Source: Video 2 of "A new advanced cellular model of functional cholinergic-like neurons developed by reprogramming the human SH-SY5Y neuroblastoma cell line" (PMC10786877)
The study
The authors test culture protocols meant to differentiate the human neuroblastoma line SH-SY5Y into neuron-like cells, and examine the cells' electrical activity, shape, synaptic markers, vesicle traffic and mitochondria.

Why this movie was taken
It is one of a pair of live recordings of the same protocol at two ages, 10 and 40 days of differentiation (DIV); this one is 40 DIV. Cells were mixed with growth-factor-reduced basement membrane matrix as a thin 3D culture in a 96-well plate, given 7 days of pre-differentiation with retinoic acid, then differentiated with NGF, neuregulin β1 and vitamin D3 added to that medium ("3D DMAP2 Mix"). Imaging is label-free digital phase contrast (grey; no fluorescent marker) on an Operetta CLS at 63×, 37 °C and 5% CO2. Single panel. The methods give one image every 5 min for 18 h; the file has 169 frames, fewer than that would give, so its exact span is uncertain. No clock or scale bar is visible in the first and last frames.

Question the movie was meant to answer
How do the cells and their neurites behave over hours at this stage of differentiation, and how much does the network change?

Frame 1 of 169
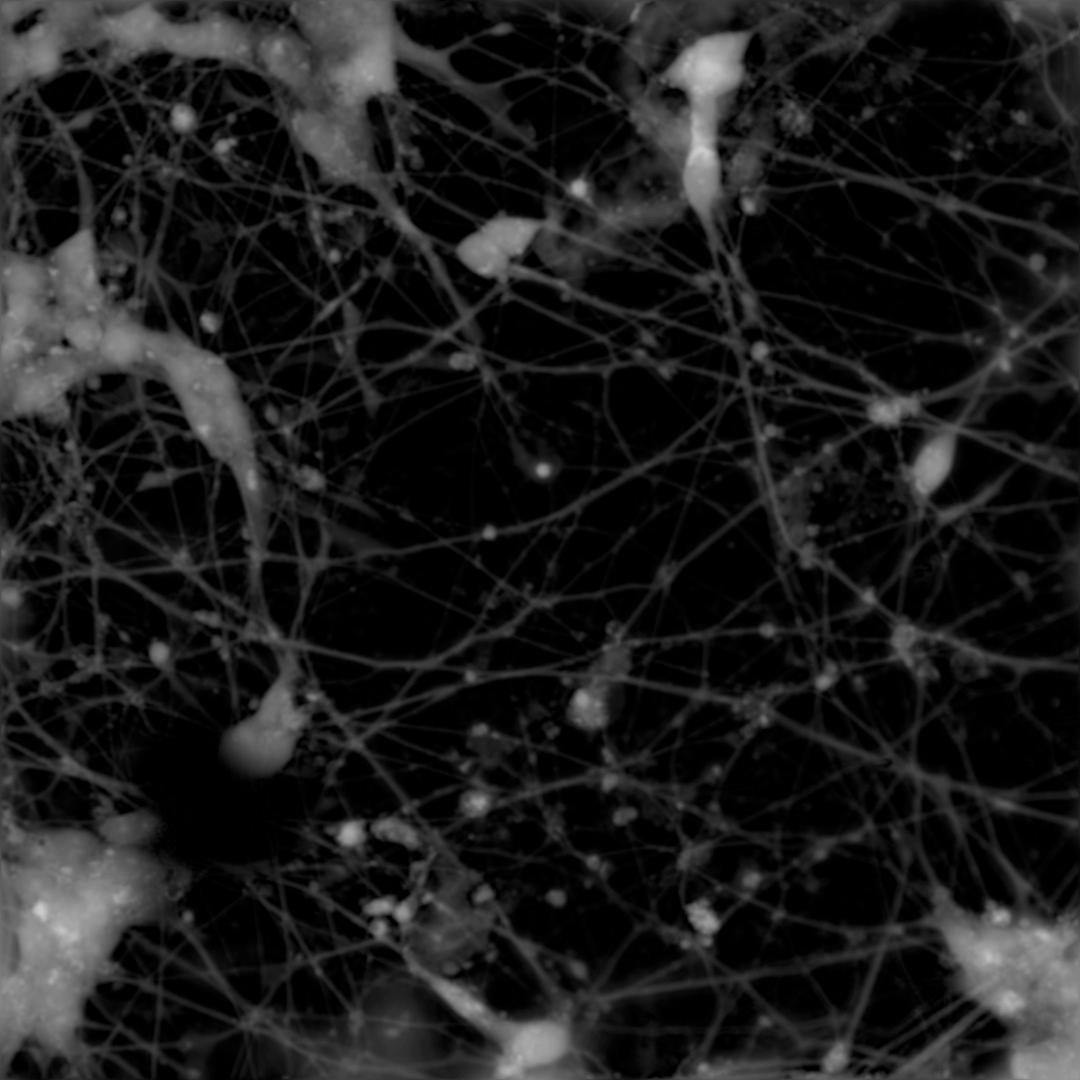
SH-SY5Y neuroblastoma cells have here been pushed from proliferation toward a neuron-like state: retinoic acid favours cell-cycle exit, then NGF, neuregulin β1 and vitamin D3 act through Trk, ErbB and vitamin D receptors to support survival and neurite growth. In such cells microtubules form the neurite core and carry cargo, actin drives growth cones, and adhesion and tension set neurites' course. The recording asks whether this 40-day network still rebuilds itself or has settled.

At the start the culture is already densely wired. Cell bodies, which stand out because contrast follows optical thickness, are mostly packed into ganglion-like clumps, one tapering into a thick cable; only a few lie alone or in tandem along a process. Between them, long neurites span many cell-body widths, crossing, branching and running together in bundles. Many are nearly straight, suggesting that they are under tension, which probably also helps gather somata into clumps.

Small rounded bodies dot the mesh; some on neurites may be varicosities or cargo-filled swellings, while the granular clusters are more likely remnants of dead cells. Faint, flatter shapes may be substrate-adherent cells or out-of-focus ones. Contacts are visible, but synapses, firing and growth cannot be judged from one unlabelled frame.

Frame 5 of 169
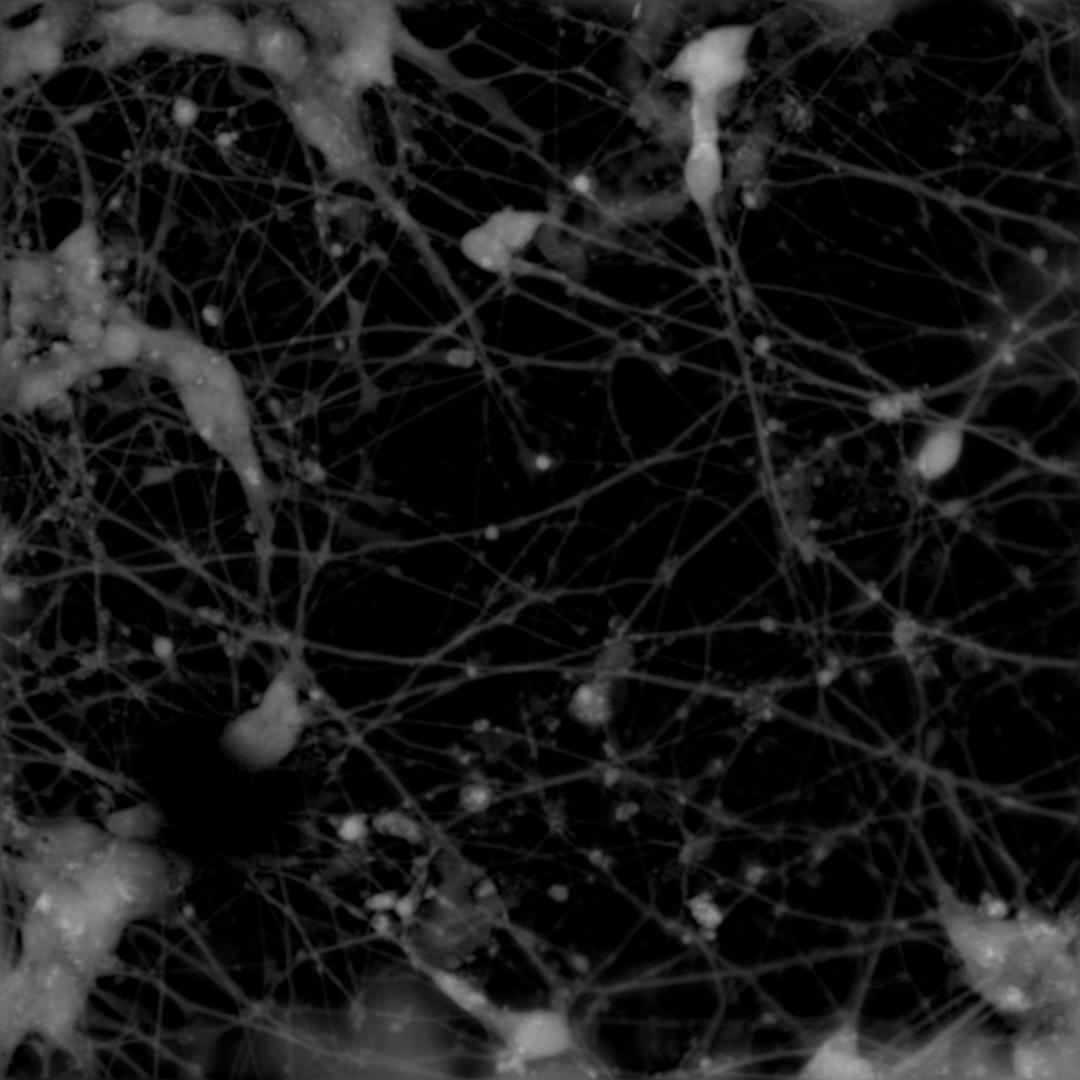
The network mostly holds its wiring over these few frames, about 20 minutes if the stated 5-minute interval applies, while some cell bodies move within it. The long bundles keep their crossings and branch points, as expected of adherent, tensioned neurites with stable microtubule cores. The small shift shared by the whole culture is probably stage or gel drift.

Beyond that shift, a soma comes into view at the lower border, at the foot of a neurite running up into the mesh. The spindle-shaped cell on the right edges slightly toward the junction above it. Both could be actomyosin-driven movement along neurites or passive pulling by them; so short a displacement cannot separate the two.

The left-hand clump, above the thick cable, opens small gaps between its cells, suggesting that its somata are rearranging, although a focus change could contribute. No neurite clearly forms or is lost.

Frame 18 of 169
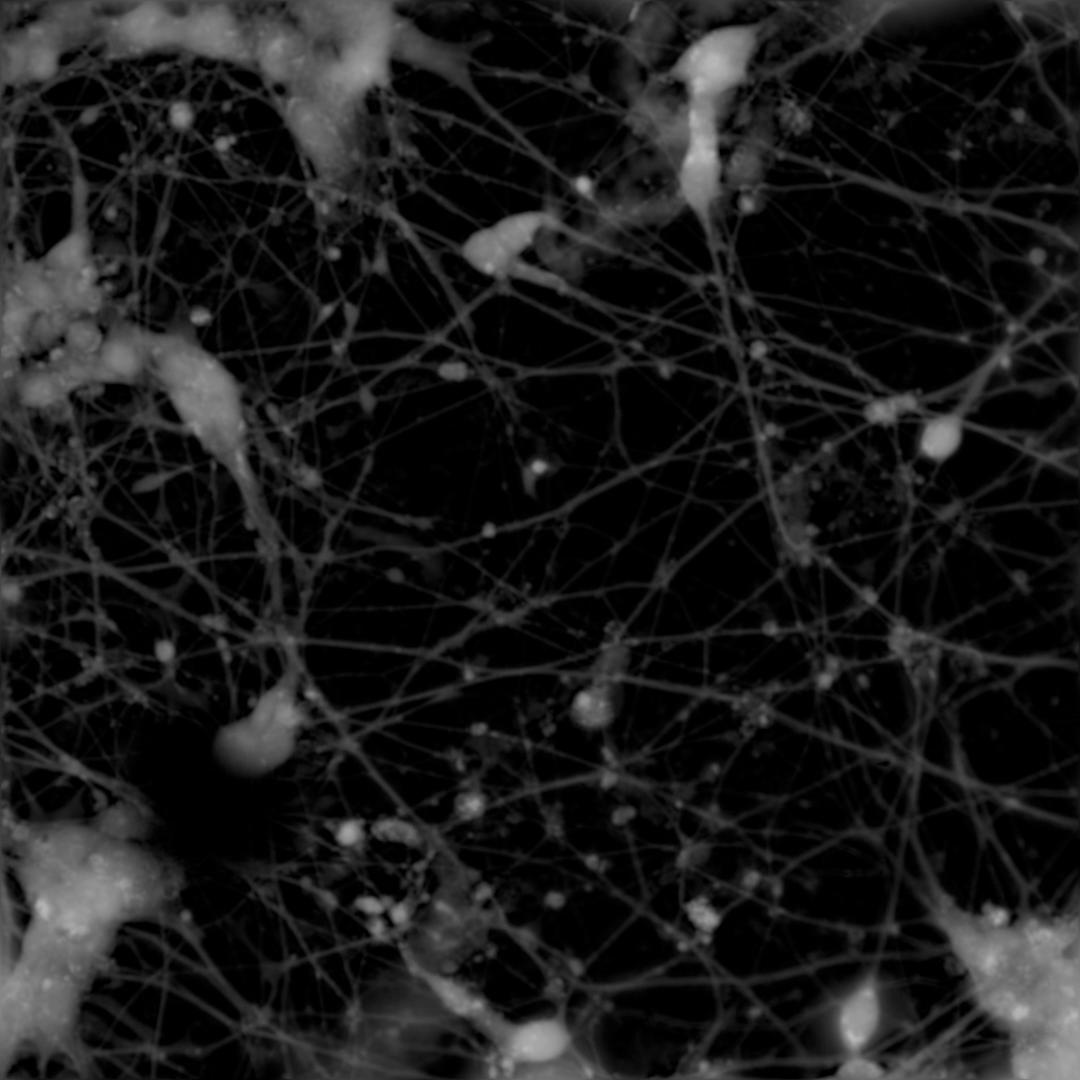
Cell bodies keep travelling and regrouping along a network whose main bundles stay in place. The soma at the lower border advances by roughly its own length in about an hour (at the stated interval), becoming a spindle aligned with the neurite ahead, with another rounded body appearing behind it. This progressive movement against steady neighbouring bundles favours translocation along a neurite, as in migrating neurons, where microtubule motors and actomyosin move the nucleus and soma. Pulling by the neurite remains possible. The spindle cell on the right rounds up and moves only slightly nearer its junction.

Somata are also redistributing within the clumps. On the left, the cable's proximal part bunches into a swelling while its far end thins, and the gaps in the adjoining clump persist, making rearrangement likelier than a focus change. The upper clump blunts its taper as the cable beyond thins distally, suggesting local retraction, although some of it may have left focus. Wiring thus outlasts soma position.

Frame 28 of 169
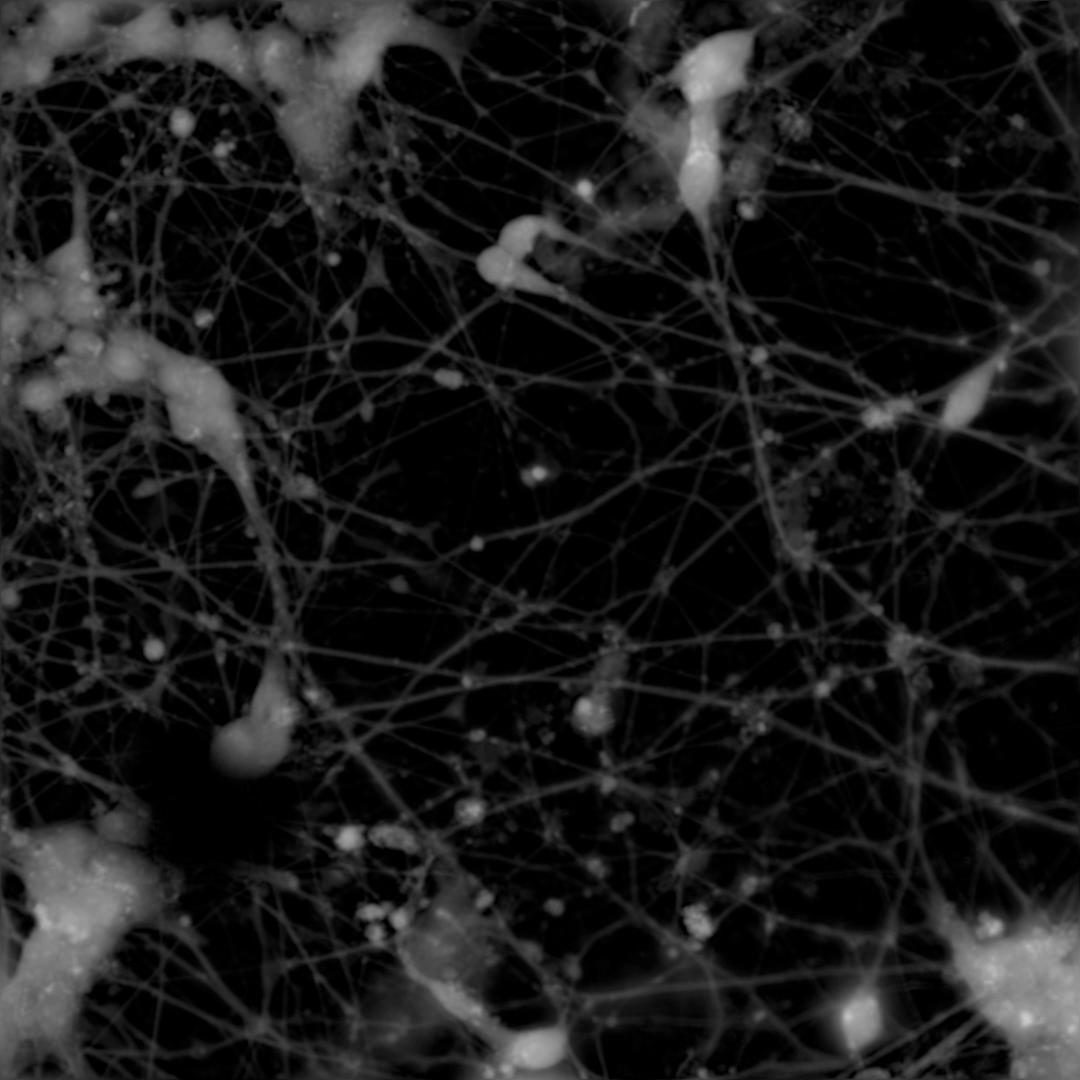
Single cell bodies move in bursts along a network that stays put. The cell on the right sits rounded at the base of its thick process for roughly half the interval, then within about 25 minutes (at the stated rate) stretches into a spindle and slides about a soma length toward the junction. The surrounding bundles barely shift. This pause-and-burst pattern resembles the saltatory soma translocation of migrating neurons, in which dynein and actomyosin pull or squeeze the nucleus toward the leading process (PMC7490296). Its earlier rounding was therefore probably a pause, although release of tension along the process could also produce the jump.

The soma at the lower border shows the other phase: it stops advancing and shortens, while the body behind it stays near its foot, now only partly in view.

The bent body near the centre resolves into two rounded lobes, each continuing into its own process. These are probably two touching cells sliding apart; no mitotic rounding supports division. Rounded somata also become more distinct in the left and upper clumps, perhaps through further rearrangement.

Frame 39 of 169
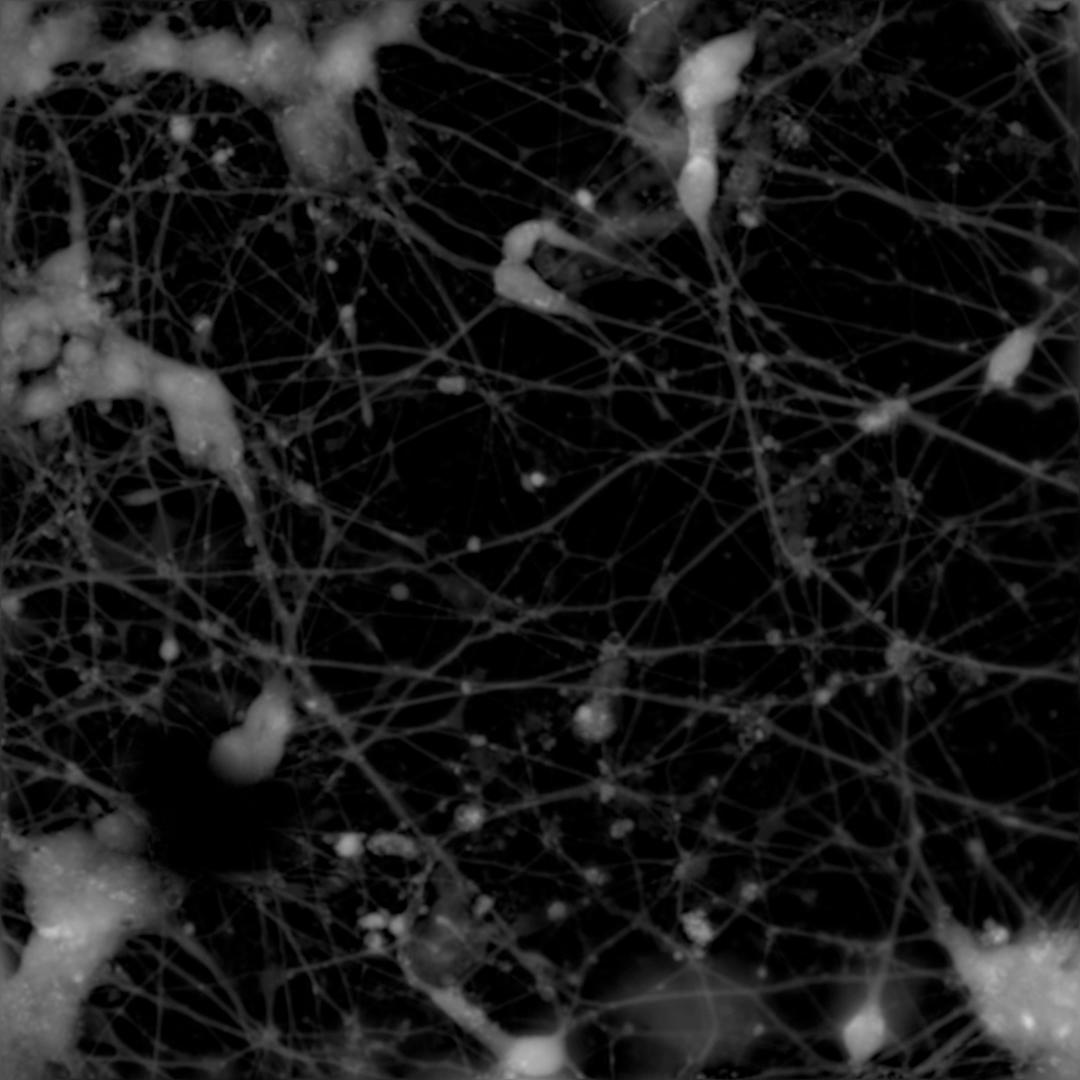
The spindle cell on the right keeps translocating, now as a steady glide. It covers about a soma length in about 55 minutes (at the stated interval), toward the junction ahead of it, and the bundles around it barely shift. Continuous progress fits sustained soma translocation better than a single release of tension, so "burst" describes only part of its motion. On the way the soma overtakes a small bead that has sat beside this route since the first frame; the bead shifts only slightly and shows as a bulge on the passing flank, so the angular rear is partly the bead. Thin processes still trail from the soma's back. Passive towing remains possible.

The soma at the lower border slips back slightly into a teardrop pointing along its neurite, so its travel is not one-way.

Near the centre, the lower of the two touching cells loses its rounded bulge and elongates into its own process, supporting sliding between neighbours.

The upper clump draws in its tip and a gap opens along one side, consistent with continuing compaction, though its blurred edge could partly reflect focus.

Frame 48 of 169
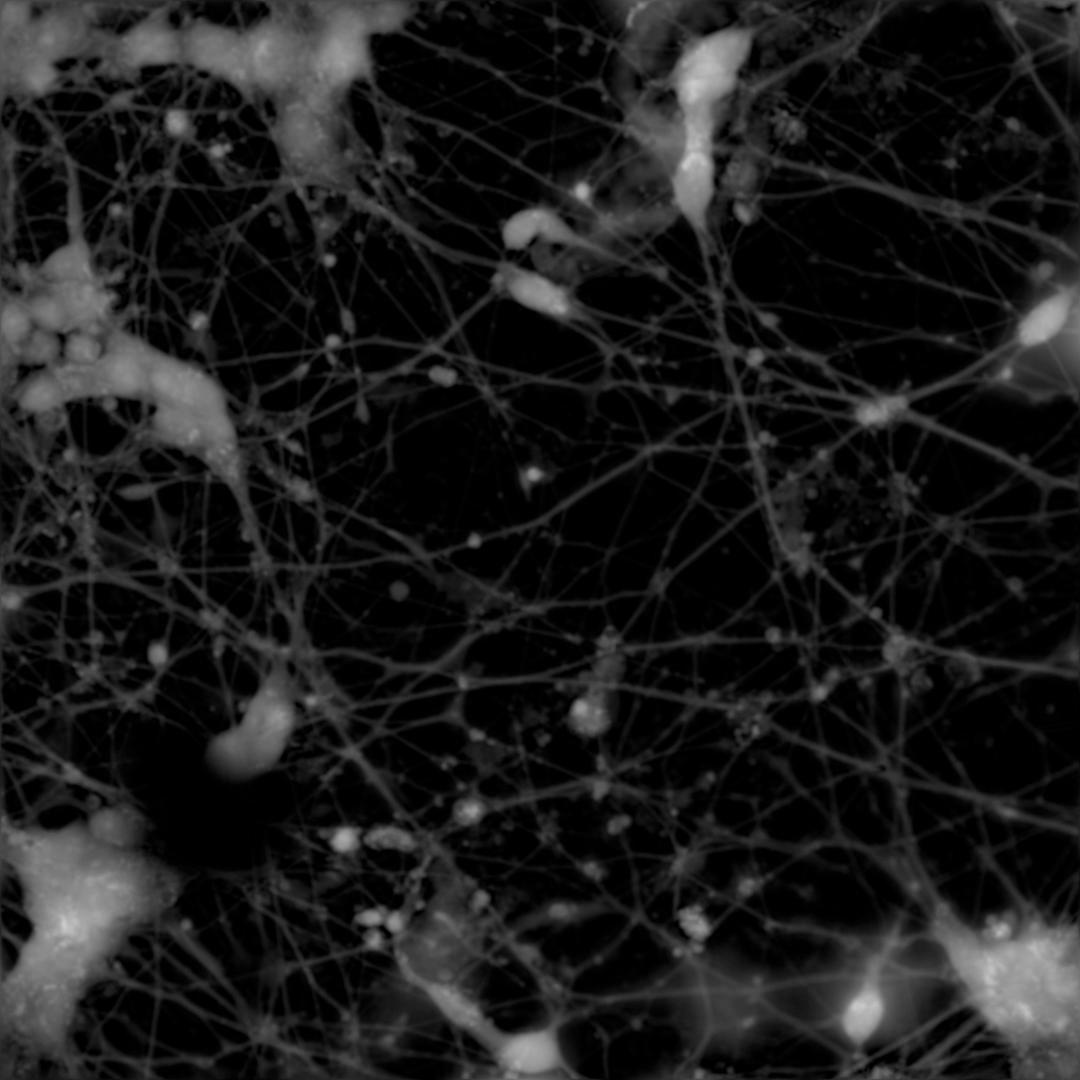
A process now lets go of the network. The soma at the lower border has kept a long leading process joined to the strands above the neighbouring clump; their junction slides down the strands, and in the last 10 minutes or so of this interval (at the stated rate) the process comes free and starts to shorten. Loss of adhesion at its tip under actomyosin tension would explain this. The soma meanwhile resumes its slow advance, beyond the shared drift.

The spindle cell on the right keeps gliding, by most of a soma length in about 45 minutes, and clears the bead it has been overtaking. The bead first looks like a bud on its rear and is then left on a thin neurite beside the bundle. Because that bead lay there before the cell arrived, it is more likely an older varicosity or remnant nudged aside than cytoplasm shed by the cell. Thus it is no evidence that the soma squeezes out of its rear.

Near the centre, the two touching cells come apart: the lower one slides along its process and a clear gap opens below its curved partner, as expected of neighbours with weak contact. The main bundles persist around this local loss of contact.

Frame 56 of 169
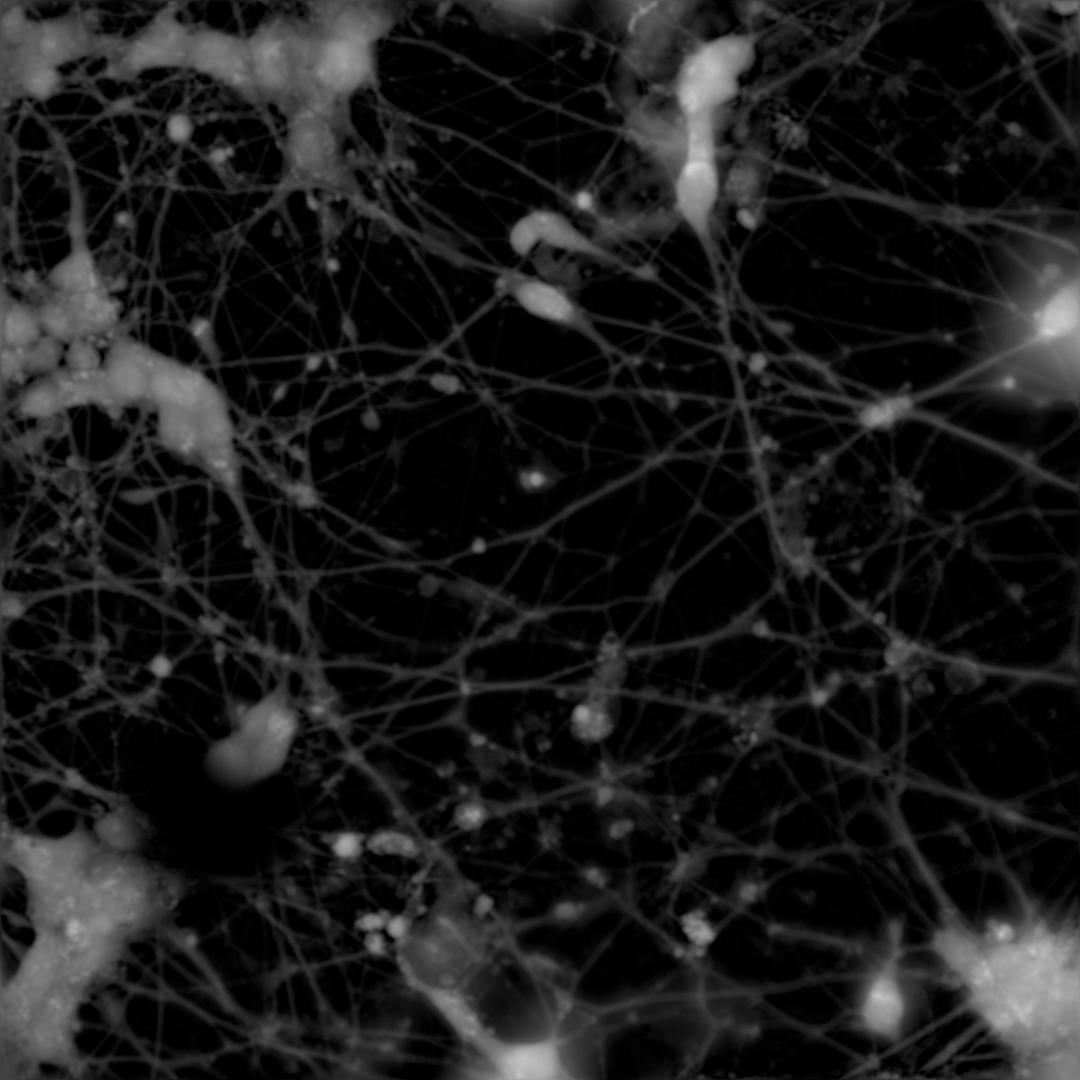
The network remodels locally once a side process has let go. Beside the lower-right clump, several splayed neurites draw together into one thicker cable within about 40 minutes (at the stated interval). The bundles crossing it hold their course, so a focus change alone is unlikely. The neurites are probably zippering: in olfactory axons, shaft adhesion competes with tension, and a drop in tension lets axons zip together (PMC5478281). The merging follows the detachment of the neighbouring soma's leading process from these same strands, so losing its sideways pull may have allowed it; the order is visible, the cause is a guess.

That freed process carries a forked tip, swings from a slant to nearly upright and keeps shortening to a stub, while its soma advances toward the clump. Actomyosin could both retract the process and draw the soma forward. One connection is thus clearly lost, which qualifies the picture of cells moving over unchanged wiring.

The spindle cell on the right slides further toward the edge, while the bead it passed stays nearly fixed. The formerly touching pair near the centre pauses.

